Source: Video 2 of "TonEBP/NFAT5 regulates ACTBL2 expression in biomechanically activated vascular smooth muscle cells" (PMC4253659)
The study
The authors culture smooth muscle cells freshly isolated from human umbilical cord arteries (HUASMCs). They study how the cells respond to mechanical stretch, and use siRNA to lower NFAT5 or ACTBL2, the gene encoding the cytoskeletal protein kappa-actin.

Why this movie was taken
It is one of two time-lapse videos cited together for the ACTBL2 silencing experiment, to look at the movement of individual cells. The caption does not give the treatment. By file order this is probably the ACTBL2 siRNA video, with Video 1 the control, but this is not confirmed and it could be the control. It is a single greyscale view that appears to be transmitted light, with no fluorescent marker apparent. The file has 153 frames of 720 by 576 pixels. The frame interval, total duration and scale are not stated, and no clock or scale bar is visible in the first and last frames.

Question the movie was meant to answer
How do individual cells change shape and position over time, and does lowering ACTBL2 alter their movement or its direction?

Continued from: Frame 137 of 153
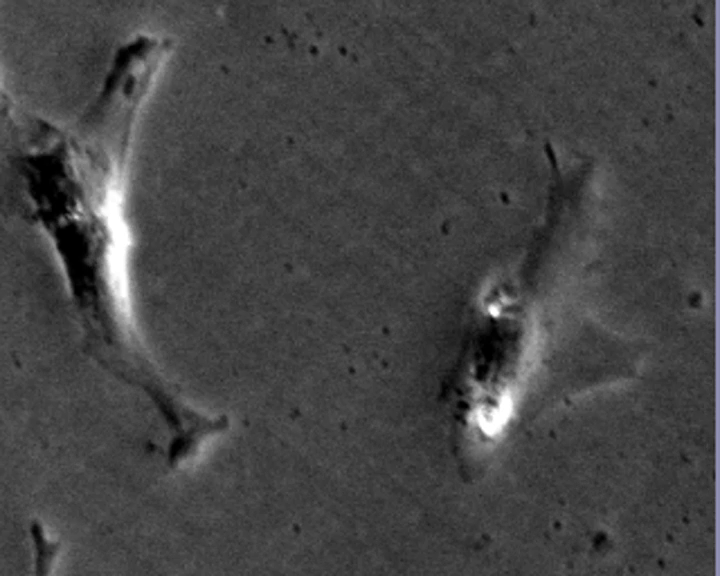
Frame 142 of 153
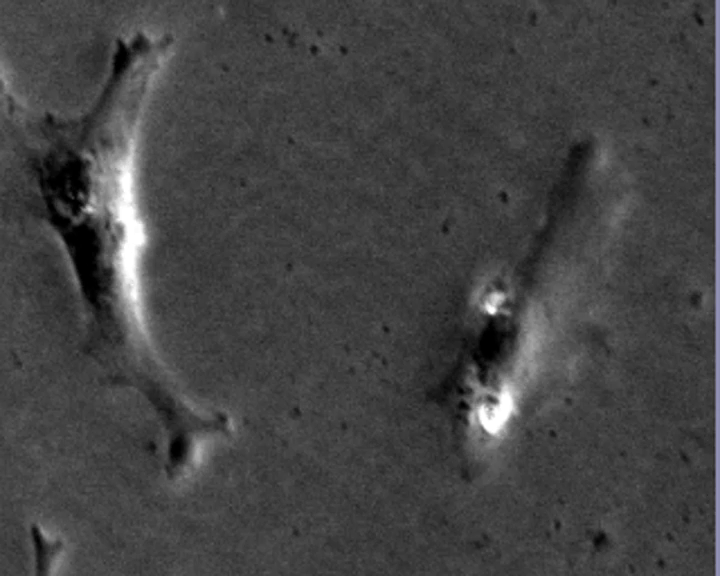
The main cell finishes dismantling its side arm and concentrates protrusion in the upper arm. The triangular sheet narrows at frame 138 and has mostly collapsed toward the flank by 139, leaving only a small spur that fades by 142. The footholds I thought were keeping its base spread therefore gave way too, probably under continued actomyosin pull. The upper arm loses its dark spike, spreads into a broad, flat end by 140, then gathers its tip into one blunt point while a pale sheet widens along its outer side. Membrane and tension freed by the collapse could favour this lamella, but the body and its refractile clusters still do not follow.

The neighbour keeps translocating sideways: its dense body and leading margin advance together while both feet stay nearly in place. Its trailing side clears the edge of view further, showing an inward-curving rear margin and a thin strand trailing behind, probably still attached. The upper foot's edge breaks into several small points, so that anchor continues to remodel under load.

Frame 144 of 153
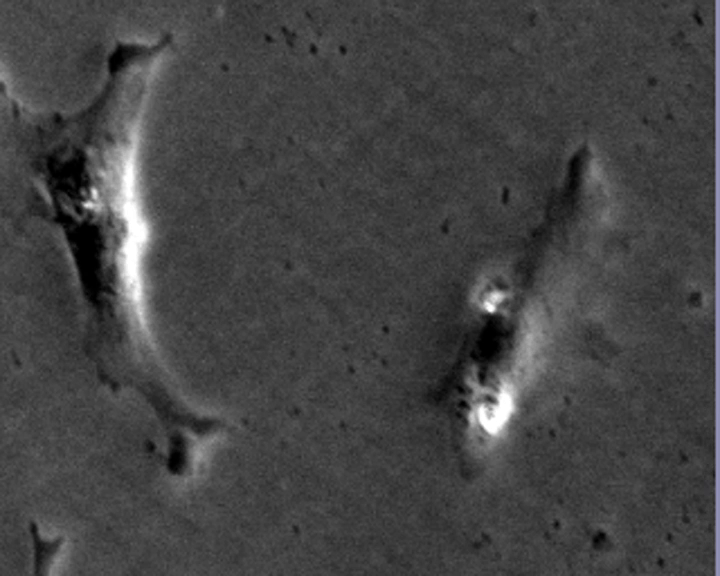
The main cell loses the lamella it had been widening along the outer side of its upper arm. That sheet's edge turns ragged and brighter at frame 143, perhaps a brief ruffle as it lifts, then draws in by 144, leaving the arm narrower and its tip sharply pointed. Its outer adhesions probably never matured enough to resist membrane tension and actomyosin pull. The tip itself holds and the body stays put, so the membrane and tension freed by the side arm's collapse bought this lamella little time.

The neighbour's body and leading margin still creep forward together, rather more slowly than before, while its edges are rebuilt. The upper foot's several points resolve into two corners joined by an inward-curving edge, as expected when tension is concentrated on the two surviving footholds. The lower foot's side prong tapers to a finer tip. On the trailing flank just above that foot, a thin strand shortens into a small, ragged bulge, suggesting that the rear is letting go in places. A pale sliver opening behind the dense body could be a gap or fold in the stretched rear sheet.

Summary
Smooth muscle cells crawl by pushing out actin-driven protrusions, anchoring them and contracting against those anchors. No molecules are labelled here, so these mechanisms are inferred. The main cell began as a long spindle. From about frame 30 to 51 its thick body moved toward a repeatedly rebuilt forked end, then paused while the tail and rear were drawn in (55–74). Its longest front stretched out of view and recoiled by 72, while new arms were already growing beside the old tail and away from the neighbour. From about 74 these arms competed: the side arm collapsed by 107, regrew and collapsed again by 139, leaving the upper arm. Meanwhile the brightest part of the body slid on toward the original front until about 104, within a nearly fixed outline, then stalled; it never followed the new arms. The neighbour built a lasting process (3–5), later lost its upper spike and raised a new upper process (92–110). From about 113 its body moved sideways between the two anchors. It slowed to about half its pace after meeting its leading margin at 125–126, then carried that margin along. The last nine frames repeat frame 144, so the apparent stillness at the end is not biology.

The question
The movie partly answers how individual cells move. The main cell changes shape constantly, advances early (1, 42, 110), then moves its protrusions to the other side without its body following (110, 126, 144). The neighbour moves late and more directionally (110, 126, 144), so protruding and travelling are separable. The companion Video 1 shows a different style: its tracked cell keeps one broad, ruffling front that turns but is not replaced from behind, and trails a tapering rear. In image distance it travels more than twice as far as the brightest part of the main cell here over a similar number of frames. That contrast would fit Video 1 as control and this movie as ACTBL2 silencing. Later papers also report that the original study found reduced motility after silencing, and that ACTBL2-knockout melanoma cells form lamellipodia and focal adhesions differently (PMC7870945). But neither movie states its treatment, scale or frame interval, nothing reports kappa-actin, few cells are seen, and the two followed cells here differ from each other. The movie alone therefore does not show that lowering ACTBL2 alters movement or direction. Tracking many cells in both conditions would be needed.

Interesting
1. The main cell's replacement protrusions often start before the old front recoils (65–72, 95–107, 113–116). Fronts may compete for actin, membrane or adhesion, rather than recoil triggering regrowth. In neutrophils, membrane tension raised by one front limits actin assembly elsewhere and can support such competition (PMC4900667). Whether this applies here is unknown: timing confidence is moderate, mechanism confidence low. Imaging actin, paxillin and membrane tension, and cutting single arms by laser, would test it.

2. The neighbour travels across its long axis, its body moving between two held feet (113–144) and slowing once it meets the taut margin. Contractile arcs between anchors may pull it, with the margin acting as a brake. I am confident of the movement, less so of the mechanism, because part of the cell was out of view. Traction-force imaging, local myosin inhibition and a wider field would help.

3. A dark speck stays where the main cell's tail last held, and is still there at 144. No such speck stands out there while the tail's shaft lies over that spot (52–62), and it coincides with the tip from about 66, which favours membrane torn off at a firm adhesion over debris the cell uncovered. Confidence is still low. Membrane dye with integrin or tetraspanin labelling would distinguish these.

